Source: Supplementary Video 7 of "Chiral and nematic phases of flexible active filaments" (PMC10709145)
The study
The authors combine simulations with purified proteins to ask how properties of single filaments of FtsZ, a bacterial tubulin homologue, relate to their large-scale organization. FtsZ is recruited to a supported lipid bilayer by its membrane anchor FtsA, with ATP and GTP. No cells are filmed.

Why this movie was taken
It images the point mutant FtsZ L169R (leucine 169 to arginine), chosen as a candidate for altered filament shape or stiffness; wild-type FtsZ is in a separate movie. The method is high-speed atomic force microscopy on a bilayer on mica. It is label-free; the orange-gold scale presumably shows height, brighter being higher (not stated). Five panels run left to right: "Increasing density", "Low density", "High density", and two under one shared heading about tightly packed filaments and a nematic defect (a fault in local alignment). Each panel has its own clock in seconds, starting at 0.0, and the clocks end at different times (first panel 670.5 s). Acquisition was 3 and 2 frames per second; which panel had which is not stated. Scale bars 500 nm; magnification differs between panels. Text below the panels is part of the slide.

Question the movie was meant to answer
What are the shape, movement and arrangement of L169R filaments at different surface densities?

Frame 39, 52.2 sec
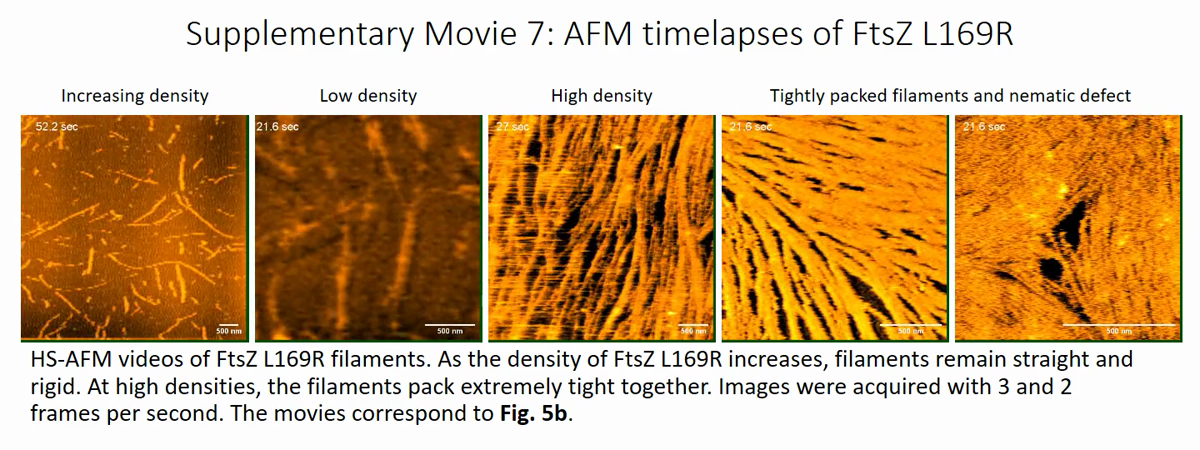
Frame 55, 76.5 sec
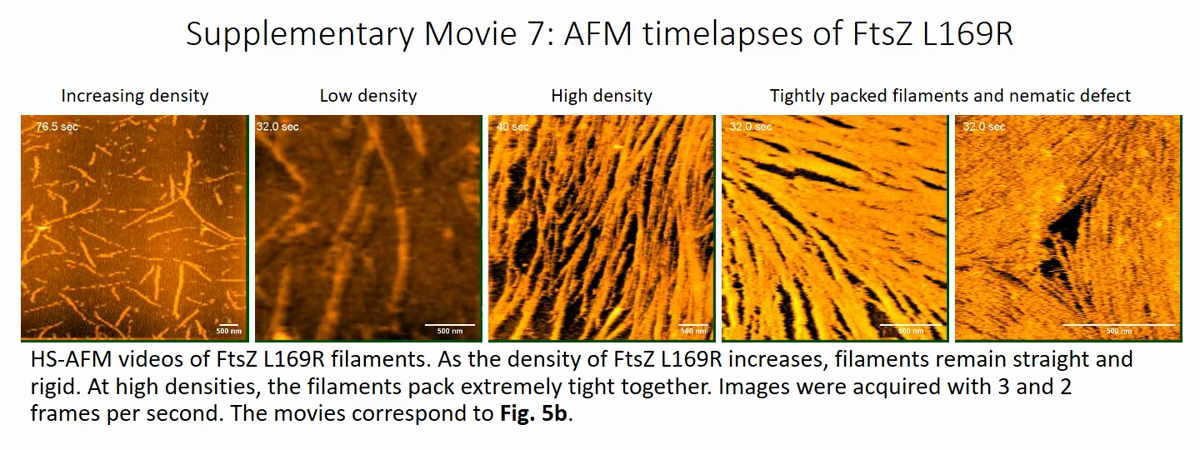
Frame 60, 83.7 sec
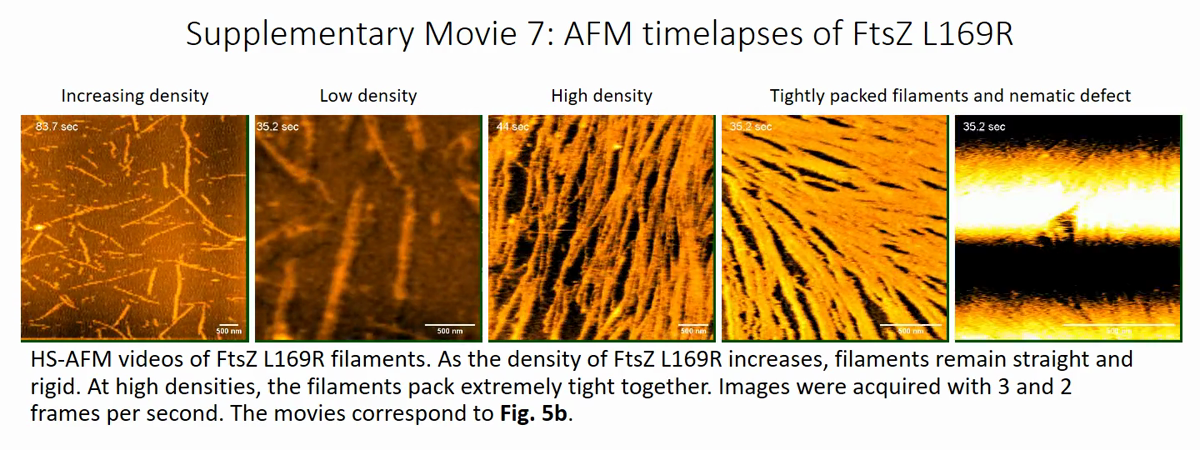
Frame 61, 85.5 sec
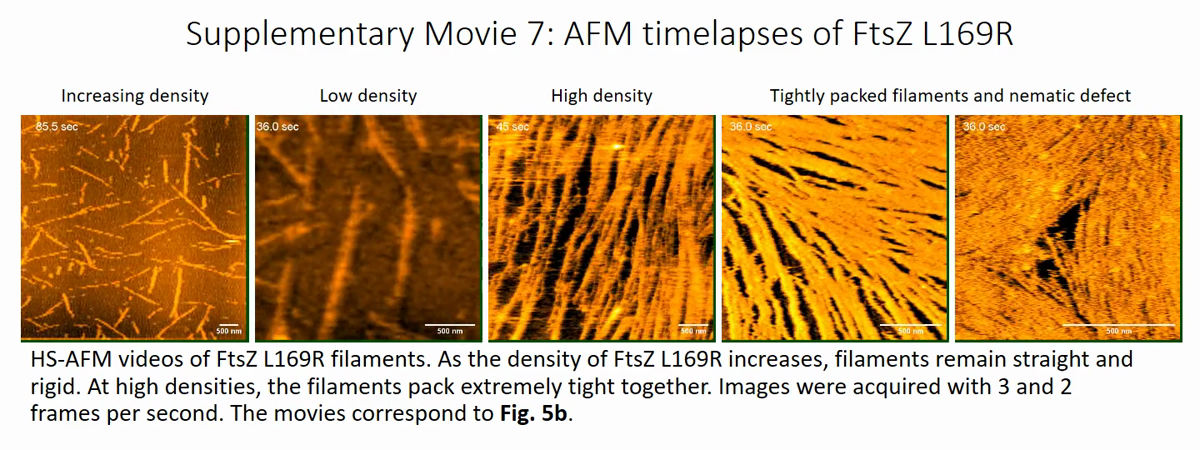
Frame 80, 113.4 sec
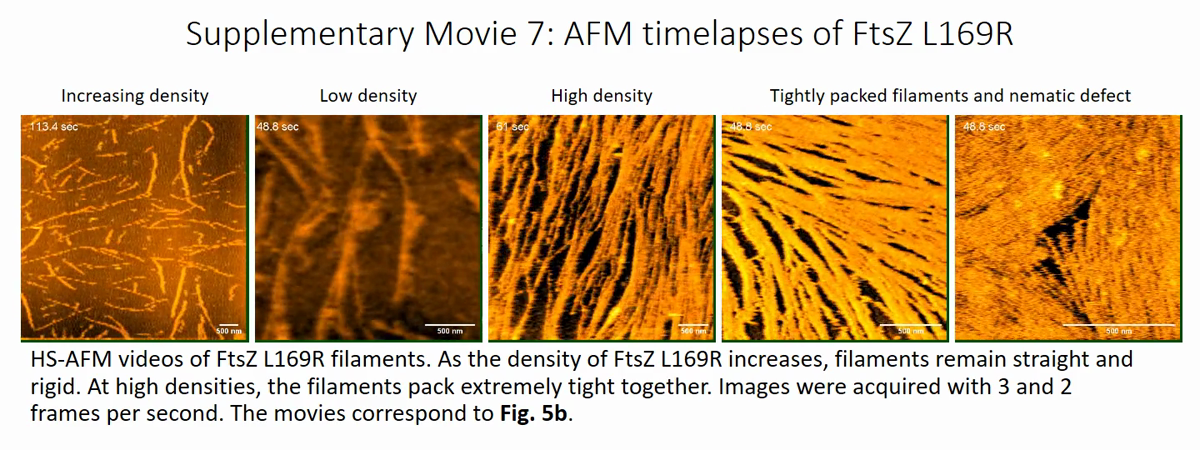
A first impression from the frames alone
Two early steep filaments become founders of a second orientation domain. Seen: two steep filaments present by 52-84 s stay at their sites to 670.5 s. They thicken by gaining parallel neighbours and never turn to join the shallow majority. The lower group widens from about 0.3 µm at 327 s to about 0.9 µm at 670.5 s. Established: crowded stiff rods align locally, and L169R is reported to favour lateral association. Inference: the early, nearly random layout of a few stiff filaments may be copied into the dense state, giving orientational memory instead of relaxation to one global direction.

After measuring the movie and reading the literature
Two early FtsZ filaments seed lasting misaligned bundles
In one filmed field of a mutant bacterial division protein, two early upright filaments grew into fan-shaped bundles that never joined the mostly horizontal layer, while most other early upright filaments were overwritten, so the early layout was only weakly carried forward.

What cannot be tested here comes first: there is one field, two sites picked in hindsight, no rotated scan and no labelled late protein, so the cause stays open.

The observation holds at 2 of 2 sites. Two near-upright L169R filaments appear on the right of the increasing-density field by about 60 s, and drift-corrected kymographs follow each as an unbroken ridge to the end. The lower is about 0.14 µm wide until 160 s, 0.28 µm near 327 s and 0.8-1.0 µm at 545-640 s; the upper reaches 0.5 µm. Both stay steep. They also wander 0.2-0.5 µm in opposite directions, gain members as splayed fans, and the lower group takes in a second steep filament by 110-160 s. AFM shows continuity of a structure, not of its subunits.

The interpretation is partly supported. Two early filaments look like founders. The sparse layout as a whole is not copied faithfully: of 8 steep filaments at frame 46, 3 sites, founders included, kept a similar axis at frame 224, and early steep pixels ended steep no more often than the field average. Steep share fell from 0.37 to about 0.13, so the field did relax towards one direction.

One result goes against a clean 'no memory' reading. With drift corrected, the map at 52-84 s predicts the final map weakly but above chance (r 0.29-0.33, null maximum 0.17). Without the founder regions it is borderline (0.16-0.28). From 113 s prediction is clear even without them (0.38, null maximum 0.24). The pattern stiffens gradually rather than locking at one moment.

The likeliest account is that this slowly depolymerising, closely packing mutant cannot remove a misaligned filament once it has bundled. That is inference. Pinning by the support is not excluded, and since the majority lies within 5° of the apparent fast-scan axis a tip effect may contribute. WT defects also outlast observation according to the paper, and WT TIRF patterns at high concentration persist too, so persistence alone is not specific to the mutant.

The source paper prints this field in Fig. 5b with the fans visible; by 1,270 s the upper wedge remains while the lower fan has largely merged into the layer. Founders are not discussed in the passages read. PMC11473364, using HS-AFM data I infer to be from this paper, already reports that L169R leaves nematic defects unresolved, and PMC6566678 shows anchored FtsZ growing from scattered nuclei and thickening sideways. What remains new is a single-field illustration of a known mechanism.

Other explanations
1. Wholesale memory of the sparse layout (first reader's strong form), about 10%. For: weak whole-map prediction from f39 and persistent founders. Against: most early steep filaments overwritten, f20 near null (0.13, p95 0.11, max 0.15), founder-excluded map borderline until f80 (0.38 against max 0.24).
2. Site pinning by a substrate, membrane or FtsA feature, successive filaments being trapped at one spot, about 15%. For: several filaments meet at the same apices. Against: the two sites move in opposite directions, no visible feature. Not excluded.
3. Scan or mica bias as main cause, about 8%; as contributor to the horizontal majority perhaps 30%. For: the majority ends 1-5° from horizontal, the apparent fast-scan axis; mica orients covalently attached FtsZ; steep filaments look slightly thicker (3.6 vs 2.7 px at f51), so part of their prominence may be scan anisotropy. Against: other L169R panels lie at about -74° and 27-39°, though their scan axes are unknown.
4. Display or frozen-frame artefact, about 2%: only 3 near-duplicate frame pairs.

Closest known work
PMC11473364 (opened by passages), nearest: its HS-AFM data are credited to its ref. 9, which I infer is the source paper. It states that L169R does not resolve nematic defects and stays less ordered than WT, because treadmilling normally dissolves misaligned filaments; in arrested simulations defects arise stochastically as filaments nucleate. Same mutant and mechanism. Left as new: following 2 individual steep filaments into 2 domains, and the early-to-late map test, in 1 field.
PMC6566678 (opened by passages): covalently attached E. coli FtsZ nucleates at scattered sites, grows straight until blocked, then adds sideways into a dense oriented layer. Same sequence; different anchor, two mica-related directions.
PMC7545167 (opened by passages): septin filaments template parallel neighbours on HS-AFM. Same idea, different protein.
PMC10709145 (source, opened by passages).

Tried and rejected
Automatic component-linking lifetimes failed to recover even the founders; their zero survival counts are discarded. Steep pixels per row as bundle width failed (42 px/row at f39) and was replaced by half-maximum width. The first map correlation without drift correction gave r 0.06-0.25 for f1-60 and led me to say the early map hardly predicts the final one; the drift-corrected test is stronger for f39-60 and that statement is withdrawn. A sharp lock-in window is not supported. WT HS-AFM map correlation was 0.08-0.30 to f338, then 0.67: some values exceed its null, and the field is a weak control. TIRF director self-correlation first to last: L169R 0.29-0.60 in 6 of 7 panels and 0.08 at the lowest concentration; WT 0.00-0.10 in 4 panels but 0.15-0.37 in the 3 highest, so slow change is not unique to the mutant.

